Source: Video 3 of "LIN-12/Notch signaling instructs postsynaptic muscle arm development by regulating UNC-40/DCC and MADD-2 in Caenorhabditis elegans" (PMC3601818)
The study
The authors isolated mutants in a genetic screen and ask how the vulval muscles develop as synaptic targets of the egg-laying motor neurons. They also record muscle activity in behaving wild-type and mutant adults.

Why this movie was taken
It is one of the calcium recordings from mutants. The animal is an apx-1(wy755) mutant (missense change in a Delta-type Notch ligand), adult, about 24 h after the L4 stage, moving between an agar chunk and a coverslip. The vulval muscles, which lie anterior and posterior to the vulval opening, express the calcium sensor GCaMP3 and calcium-insensitive mCherry from the unc-103e promoter. Colour shows the GCaMP3/mCherry ratio, from 0 (blue, low calcium) to 1.2 (red, high calcium); brightness follows fluorescence intensity. A title card with the colour scale comes first, then a single panel. Anterior is left and the animal moves left. Confocal slices 18 µm thick, 20 frames per second; stage and focus were adjusted by hand. No scale bar or clock is visible in the frames supplied.

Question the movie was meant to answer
How does calcium change over time in the anterior and posterior vulval muscles of this mutant, and what do the muscles and vulva do?

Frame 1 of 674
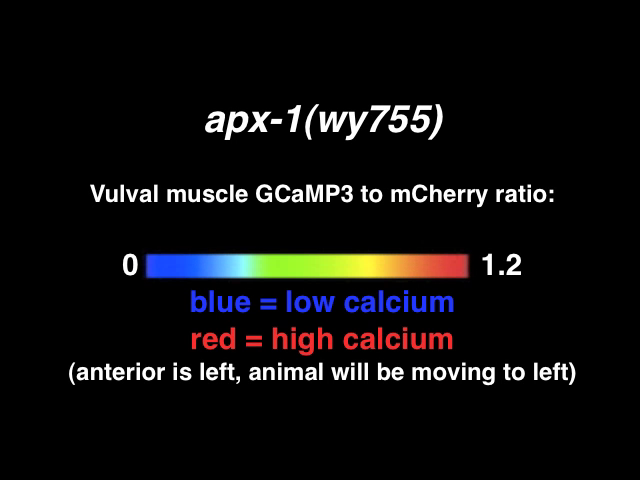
The system is the worm's egg-laying apparatus, a valve opened by muscle. In wild-type hermaphrodites, eight vulval muscles, four vm1 and four vm2, sit as anterior and posterior groups around the vulval slit. HSN and VC motor neurons synapse mainly onto vm2, whose muscle arms reach the slit and meet near those synapses. HSN serotonin and neuropeptides raise muscle excitability, and acetylcholine also drives the muscles. Calcium entry triggers contraction, and gap junctions probably help spread excitation between the cells. Other recordings show weak twitches, often timed to the body bend, and strong contractions of both groups together that open the vulva and release eggs.

This adult carries a missense change in APX-1, a Delta-type ligand that activates Notch receptors on neighbouring cells. If Notch signalling shapes the vulval muscles as synaptic targets, the mutant may show altered strength, timing or anterior–posterior coordination of calcium, though that is still a guess. GCaMP3 reports calcium, and dividing by mCherry corrects much of the error from movement and focus in a crawling animal.

This first frame is a title card giving genotype, orientation and the 0–1.2 ratio scale, so no muscle is visible yet and its calcium state is unknown.

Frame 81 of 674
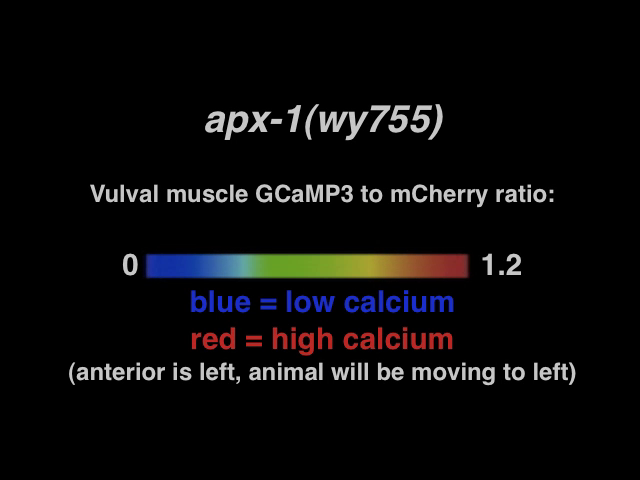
The vulval muscles have still not come into view, so this interval says nothing about their calcium, their contraction or the state of the vulva. Only the title card is present, and its dimming, scale bar included, is a fade toward the recording and not a fall in the GCaMP3/mCherry ratio.

The first muscle frames should give this mutant's starting state: whether the anterior and posterior groups both rest at low calcium, and whether they match. From there, the useful test is whether a rise in one group is accompanied by a rise in the other. If the apx-1 lesion disturbs how the muscles receive or share excitation, the two groups might fire separately or unequally, but that remains a prediction until they are seen.

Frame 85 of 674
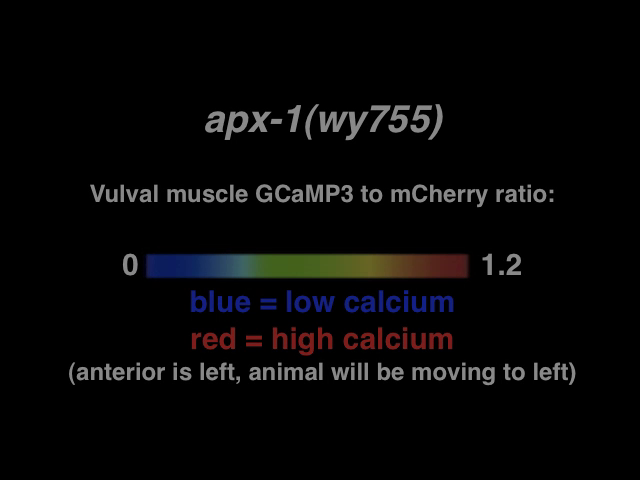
The vulval muscles are still not in view: the title card is only fading further, so their calcium, their contraction and the state of the vulva remain unknown in this mutant.

When they appear, the ratio and the brightness will need separate readings. A rise in the GCaMP3/mCherry ratio would report calcium entering the muscle cytoplasm, whereas a muscle that merely dims has probably moved out of the confocal slice as the worm crawls. Contraction needs its own evidence, such as a muscle group shortening or the vulval lips parting, because in other recordings weak calcium transients occur without the vulva opening fully.

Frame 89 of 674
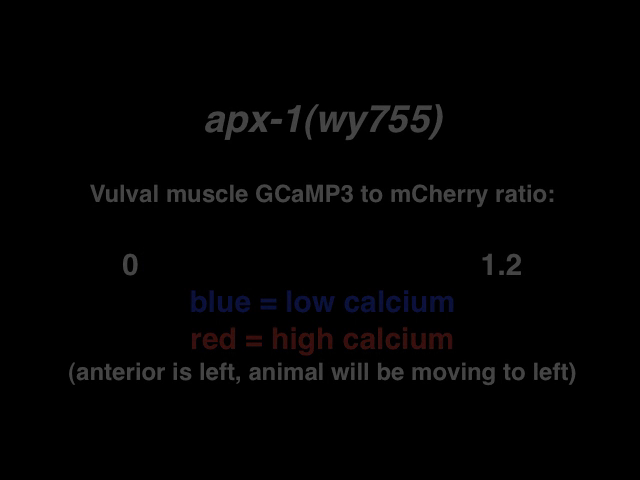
The vulval muscles are still out of view, so nothing can be said yet about calcium, contraction or vulval opening in this apx-1 mutant. The title card has nearly faded and its scale bar has gone, which is an editing change with no bearing on muscle activity.

One limit matters for reading what follows. GCaMP3 binds and releases calcium over roughly tenths of a second, so at 20 frames per second the rise of a twitch should span several frames. A true transient should therefore climb and decay across neighbouring frames within a muscle, whereas a one-frame jump would more likely come from movement or focus. Very small delays between the anterior and posterior groups may be blurred by the sensor, but a group that stays low while the other fires should be easy to recognise if both are in focus.

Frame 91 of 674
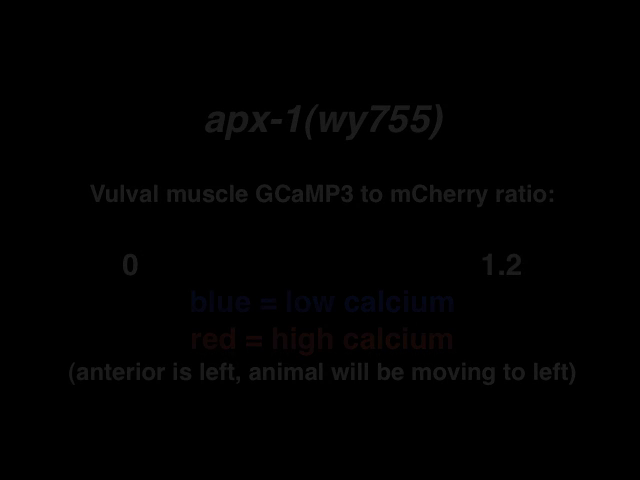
The vulval muscles are still not in view, so this interval adds nothing about their calcium, their contraction or the vulva; even with the frame brightened, only the last of the title card shows, with no muscle beneath it.

The recording should therefore begin from an unknown point in this mutant's behaviour. In other recordings, wild-type worms alternate between long quiet periods, when vulval muscle calcium is sparse and weak, and active periods of about two minutes, when twitches are frequent and eggs are laid. The rest of the movie covers only about 20 s, so it can show how the anterior and posterior groups share individual transients, but not how often this apx-1 animal enters the active state.

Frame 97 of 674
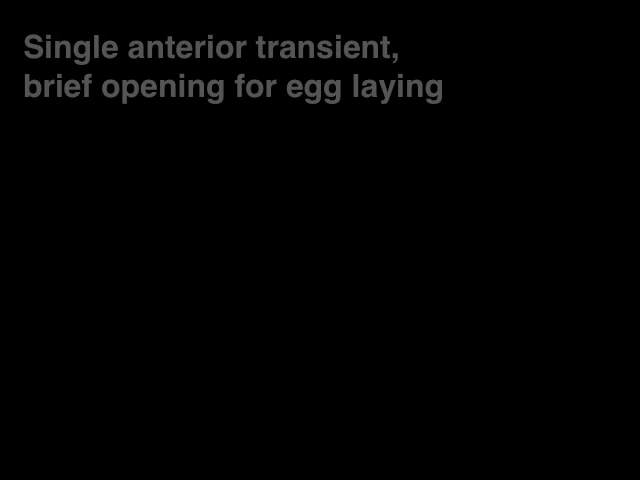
The vulval muscles are still not in view, but the authors' caption now says what to expect: a single calcium transient in the anterior group, with the vulva opening briefly to lay an egg. That is their reading, not yet something these frames show.

If it holds, calcium entry into the anterior muscles alone would be enough to part the slit for an egg, though perhaps less fully or for less time than when both groups pull together, as in other recordings of egg laying. One guess is that the mutant muscles fail to receive or share excitation across the slit, perhaps because the vm2 arms that meet there are abnormal. Showing this requires the posterior group to be in the slice, with mCherry visible, while its ratio stays low; otherwise the anterior-only pattern could be a matter of focus.

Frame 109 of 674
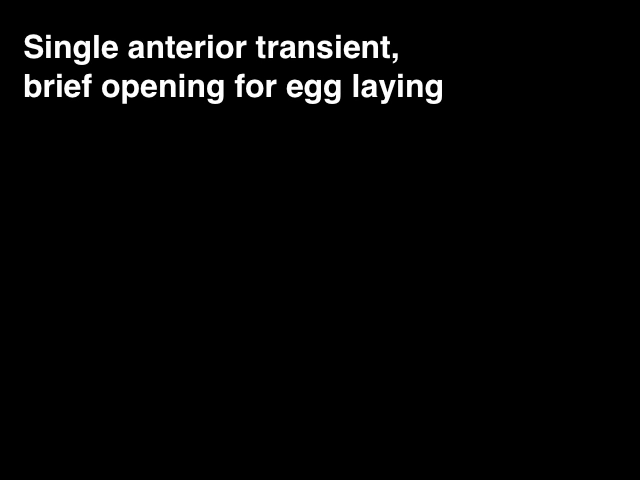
The vulval muscles are still not in view. Only the caption has brightened to full strength, so calcium and the state of the vulva in this apx-1 mutant remain unknown.

The caption's wording most simply describes one event, an anterior transient that itself parts the slit, but it could also list a transient and a separate opening in which both groups take part. The two readings have different implications. If the anterior group alone opens the slit, one-sided pull is sufficient and the posterior muscles are not needed for an opening. If both groups fire in the opening, the posterior muscles can still be excited, and the defect would probably lie in how reliably the two sides are recruited together. The test is whether the posterior ratio stays low while the inner ends of the two groups part.

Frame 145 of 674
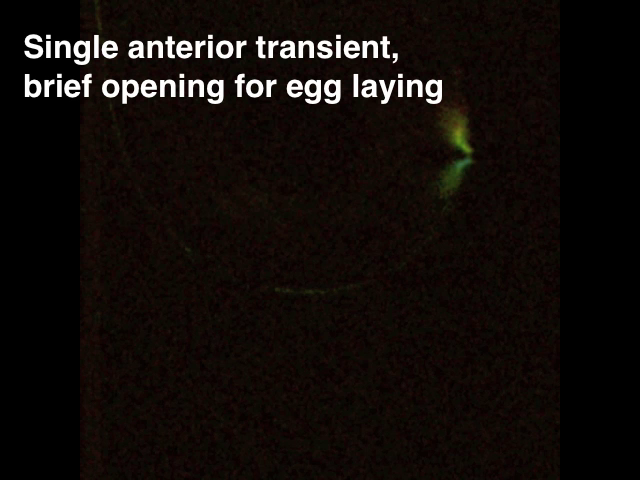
The vulval muscles are now in view and unequally loaded with calcium, with their inner ends converging on a vulva that looks closed. The faint fluorescent line is probably the ventral nerve cord, running along the outer side of the curved body. With anterior to the left, tracing that line from the vulva would make the group on its side anterior and the other posterior. On that tentative assignment, the posterior group sits above mid-scale (mean GCaMP3/mCherry ratio about 0.75 of a possible 1.2, higher in its outer part) and the anterior group lower, at about 0.5, lowest at its end near the slit.

One frame cannot show whether the difference is a posterior transient, its decay, or unequal resting calcium. Both groups are visible, so a later one-sided rise could be tested fairly. The vulva lies on the stretched side of the body bend. In wild type, twitches are phased with the bend and come mostly near the most ventrally contracted state (PMC5142809), so the anterior group's behaviour as the bend reverses is worth following. No egg is visible.

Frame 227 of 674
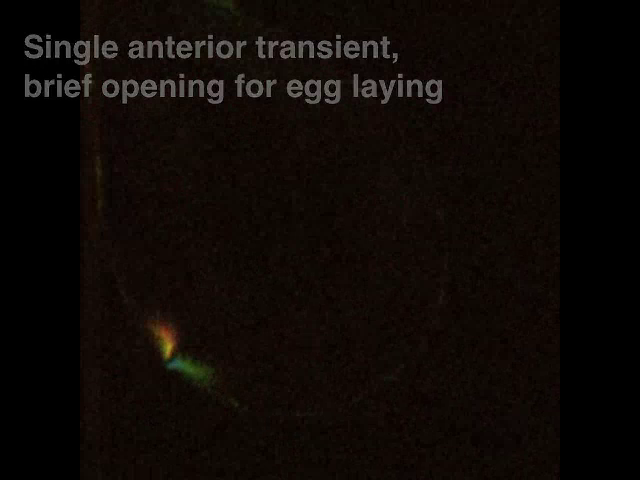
The anterior vulval muscles fire a strong calcium transient on their own and the vulva opens, while the posterior group stays low: a one-sided event with a brief opening, as the authors' caption says. The worm's forward movement carries the active group ahead along the body's path, supporting the anterior assignment. Posterior calcium, raised at first, keeps falling throughout, so it was not a fixed resting bias. Anterior calcium climbs from about 0.5 to near the top of the scale in about 0.8 s, stays there for about 1 s, then partly decays.

As the anterior group shortens, its inner end pulls away from the posterior one. The gap widens over about 1.2 s to roughly half the length of a muscle group, then shuts within about 0.3 s while the anterior ratio is still near its peak. The abrupt closure may mark an egg leaving, or tension falling before the slow sensor and near-saturated scale reveal it; eggs are unlabelled. The posterior muscles remain in view, arguing against focus loss. One-sided pull can therefore part the slit here, although the anterior excitation does not recruit the other side, probably through weak coupling or uneven synaptic drive. The vulva stays on the outer side of the bend, so bend reversal is not an obvious trigger.

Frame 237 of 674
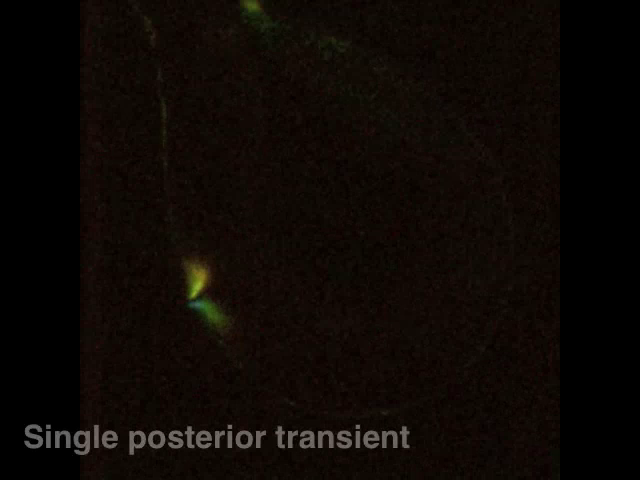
The anterior vulval muscles are relaxing: over about a third of a second their GCaMP3/mCherry ratio falls from high to upper-middle, about 0.95 to 0.8, lower near the slit than at the outer end. Calcium influx has probably waned, letting pumps in the plasma membrane and sarcoplasmic reticulum clear the cytoplasm, although GCaMP3's slow unbinding stretches the apparent decay. The inner ends of the two groups lie close together, consistent with a closed slit.

The posterior group is still low, lowest at its inner end, but its outer end begins to creep upward, from about 0.57 to 0.66. The rise starts at the end farthest from the anterior muscles, which fits a separate input to the posterior cells better than excitation crossing the slit, though the change is still small.

The first caption gives way after this one event, so it described a single anterior transient with opening. The new caption announces a posterior transient, not yet strong; if it occurs alone, the posterior muscles are excitable and the fault would lie in co-activation.

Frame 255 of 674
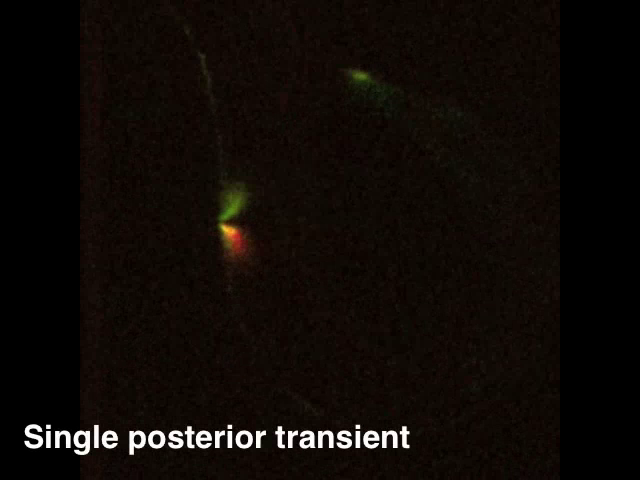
The posterior vulval muscles now fire their own strong calcium transient as the anterior group relaxes. After a slow start, the posterior ratio climbs from about 0.55 to near 1.0 in about 0.5 s, with the outer part ahead and the inner end lagging. The anterior ratio keeps falling to mid-scale, so the groups exchange roles and are not driven together. The posterior muscles are therefore excitable in this mutant, which points to faulty co-activation.

The posterior rise begins during the anterior decay, about 2.6 s after the anterior onset, too long for fast spread through gap junctions; separate or body-bend-timed synaptic input is more plausible. In wild type, vm1 cells receive VA and VB motor input that also drives the body wall (PMC5142809), a route that could reach each side without vm2. The body curve at the vulva also eases as posterior calcium rises, so stretch on the ventral side is probably lessening. The posterior group looks slightly more compact, suggesting contraction, but the inner ends stay close, giving no sign of opening.

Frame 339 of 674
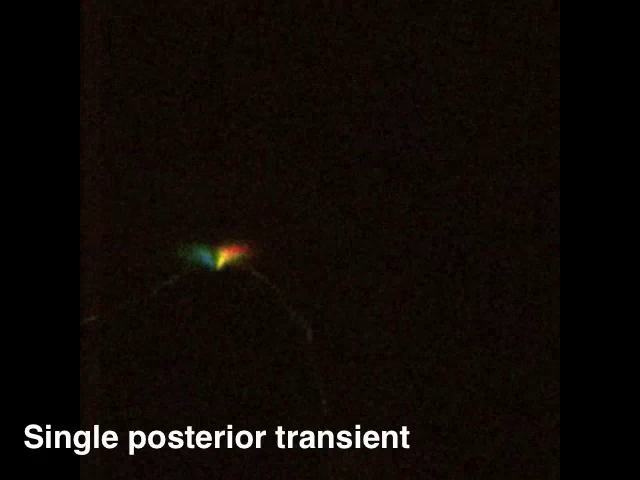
The posterior vulval muscles hold a strong calcium transient on their own while the anterior group returns to low calcium, the reverse of the earlier one-sided event in calcium but not in effect. Posterior calcium spreads to fill the whole group, inner end included, and stays near the top of the scale for about 2 s. It then falls first at the slit end while the outer part stays high, the same order as in the anterior decay. Both groups remain in view, so loss of focus does not explain the asymmetry.

The posterior group becomes short and rounded at peak, consistent with contraction, then begins to lengthen as calcium falls. Yet the inner ends stay together throughout, whereas the anterior group alone had parted them widely. One-sided pull is therefore not enough on every occasion.

Posture may be the difference: a ventral bend sweeps back over the vulva, leaving it on the inner, compressed side, whereas the anterior opening came with the vulva on the outer side. A difference in strength between the two groups, or no egg ready behind the slit, could also explain it. The posterior rise began before this bend arrived, so the bend may help sustain it but cannot alone explain it. The groups are too close for the bend's travel to account for their delay of seconds; weakly shared or unequal synaptic drive remains likelier.

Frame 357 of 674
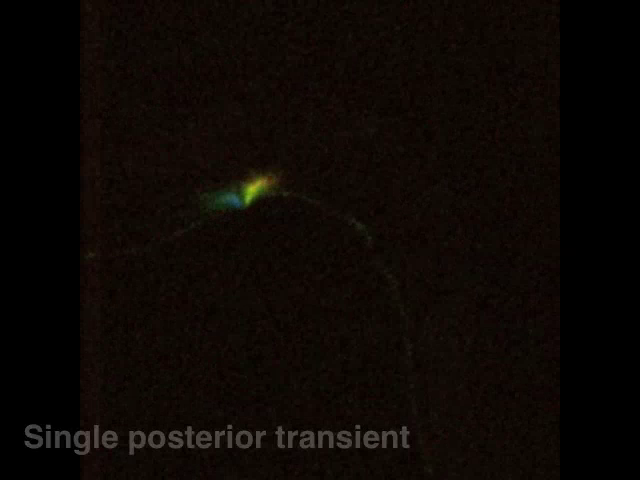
The posterior vulval muscles are relaxing: over about 0.6 s, their GCaMP3/mCherry ratio falls smoothly from about 1.0 to about 0.8, with the outer end still highest. The steady decline across many frames fits calcium clearance after excitation wanes, though GCaMP3 kinetics may prolong it. The anterior group stays low and in view, so posterior calcium at its height did not re-excite it. This strengthens the case that the two groups, each excitable, are poorly recruited together.

The inner ends stay together, giving no sign of an open vulva; egg release cannot be judged.

The strongest ventral curvature now lies behind the vulva, while the body ahead straightens and perhaps begins to bend dorsally. Posterior calcium therefore falls as the ventral bend passes backward, consistent with motor input timed to locomotion helping to sustain the transient, but one coincidence cannot establish that. Spontaneous termination is equally possible.

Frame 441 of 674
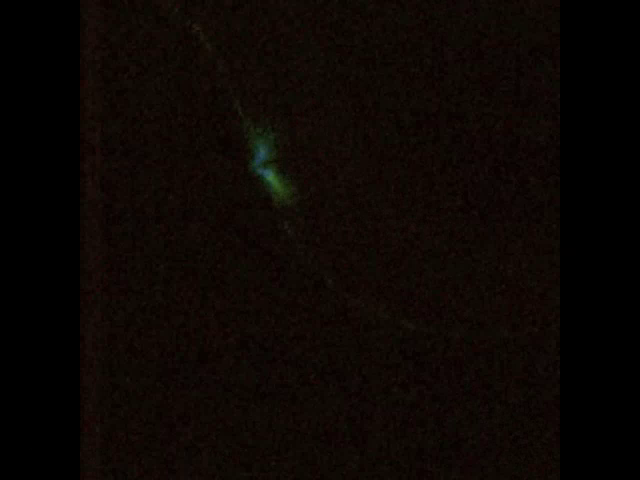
The posterior vulval muscles finish relaxing and the egg-laying apparatus returns to quiet. Over about 2.8 s, their GCaMP3/mCherry ratio falls from about 0.8 to 0.4, mostly in the first half. The slit end reaches the lowest level first and the outer end stays slightly higher, the same order as in the anterior decay. This slowing decline fits calcium clearance without renewed input. The group also lengthens early in the decay, consistent with loss of tension.

The anterior group stays low and in view, so the posterior transient ends without recruiting it. The inner ends remain together, giving no sign of opening.

As calcium falls, a dorsal bend sweeps back over the vulva, leaving it on the stretched side. The anterior transient occurred in a similar posture, yet neither group fires now, so stretch or bend phase alone is not enough; additional motor drive is probably needed. Early in this decay the posterior group passes through the raised, outer-high state it had in the first muscle frame, which may therefore have caught the tail of an earlier posterior transient.

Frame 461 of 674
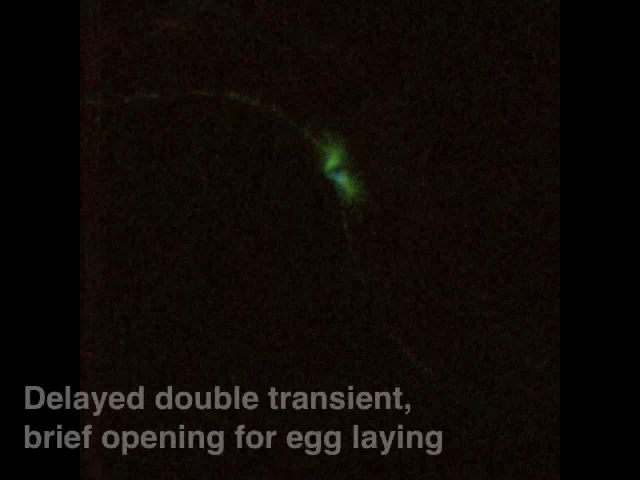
The anterior vulval muscles are being excited again, ending a brief quiet. Their GCaMP3/mCherry ratio stays at its floor of about 0.38 for most of this 0.7 s, then begins to climb over the last few frames, first at the outer end and then reaching the inner end by the slit. The posterior group holds its earlier level, with its inner end still low, so any shared event begins on one side. The slit shows no opening yet, as expected if calcium is still too low for strong contraction.

The rise begins as a ventral bend arrives from the head and puts the vulva on the inner side of the curve. In wild type, twitches come mostly near the ventrally contracted phase (PMC5142809), so locomotor-timed motor input probably supplies part of the drive.

The authors' caption predicts a delayed double transient with brief opening. If the posterior group follows, the mutant would not lack co-activation altogether: its recruitment would be late and unreliable.

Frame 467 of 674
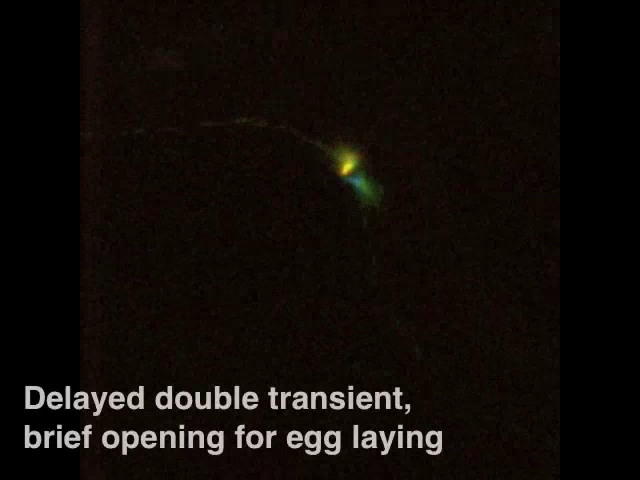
The anterior vulval muscles go from weak excitation to a strong calcium transient in about 0.2 s, while the posterior group stays low. The anterior GCaMP3/mCherry ratio climbs from about 0.45 to 0.8, mostly in the first half of the interval. The climb spans successive frames, with both groups in view, so calcium entry explains it better than movement or focus.

The ratio rises almost evenly along the anterior group, with no clear lead at the slit end, unlike the posterior transient, in which that end lagged. So near-simultaneous a rise suggests input reaching the whole group or fast spread within it. The vm1 and vm2 cells are not resolved here: vm2 could be driven at its synapses near the slit, and vm1 by the VA and VB motor neurons, which in wild type probably excite it with each ventral bend (PMC5142809).

The posterior inner end, just across the slit, remains at its lowest calcium, so this steep rise has not quickly spread across. The anterior group looks slightly more compact, perhaps starting to contract, but the inner ends stay close and show no clear opening. Any double transient will therefore be staggered.

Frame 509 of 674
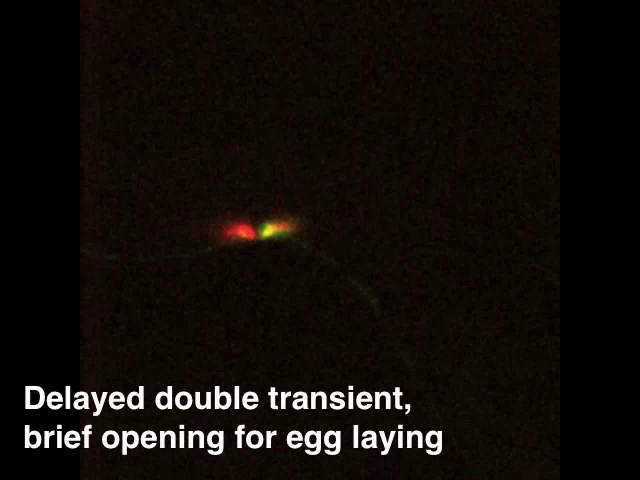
The posterior vulval muscles join the anterior group late, giving the first overlap of strong calcium in both groups in this recording. Anterior calcium exceeds 1.0 within about 0.6 s of its onset and then creeps to near the top of the scale. The posterior group remains low, its outer end rises slowly, and the whole group then jumps to upper-middle or high levels in about 0.25 s, some 1.3 s after the anterior rise.

The mutant can therefore co-activate both sides, but here recruitment is delayed. The lag argues against fast electrical spread; late or weak motor input, or weak coupling that slowly brings the posterior cells to threshold, is more plausible. Their outer end again leads, as in the solo posterior transient, which favours input arriving away from the slit.

The muscle groups begin to move apart and a thin dark line separates the inner ends, suggesting that opposing pulls are just starting to act on the slit; egg release cannot be seen. The ventral bend passes backward around the vulva as the posterior cells fire, so locomotor-timed input may help trigger them.

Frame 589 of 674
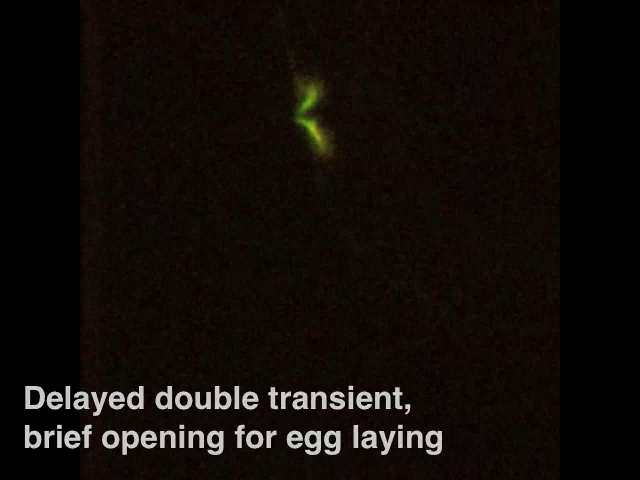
The two vulval muscle groups finally contract together and briefly open the vulva. The anterior group is already near maximal calcium; the posterior group pauses at an upper-middle ratio of about 0.9 for roughly half a second, its inner end lagging, before the whole group nears the top of the scale. The inner ends begin to part just before that second posterior rise, draw widest once both groups are near maximal, and meet again as calcium falls, all within about 2 s. The widest gap, more than half a muscle-group length, is only slightly larger than in the anterior-only transient, so two-sided pull is not required for opening here, although it may help. An egg may pass, as the caption implies, but none is visible.

Despite staggered onsets, both groups decay together, to just above mid-scale, falling first beside the slit. A shared ending suggests common loss of motor drive, perhaps with feedback from opening. The vulva shifts from the inner side of the bend, through a nearly straight posture, to the outer side as the gap peaks. Both openings thus came with the vulva off the compressed side of the bend, unlike the posterior transient that failed to open it. The mutant's muscles can contract and open the slit; prompt co-recruitment is what appears weak.

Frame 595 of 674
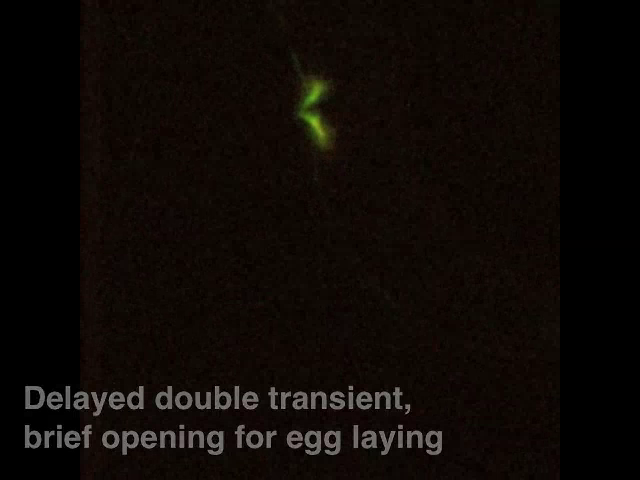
The vulval muscles continue to relax after the double transient, with the vulva closed. Over about 0.2 s both groups fall together from just above to just below 0.7 on the GCaMP3/mCherry scale, so calcium is still well above rest. The outer parts remain higher than the ends beside the slit. This fits ongoing calcium clearance, slowed in appearance by GCaMP3's kinetics, with no sign of renewed excitation in either group.

The inner ends still meet, so the slit does not reopen as tension is lost. Neither group rebounds alone, although each fired alone earlier. The shared decline fits a common loss of motor drive, as I suggested, but it cannot exclude each muscle ending its own transient, for example through inactivating calcium channels or opening potassium channels. The vulva still lies on the outer side of a shallow bend, so this posture alone does not restart a transient.

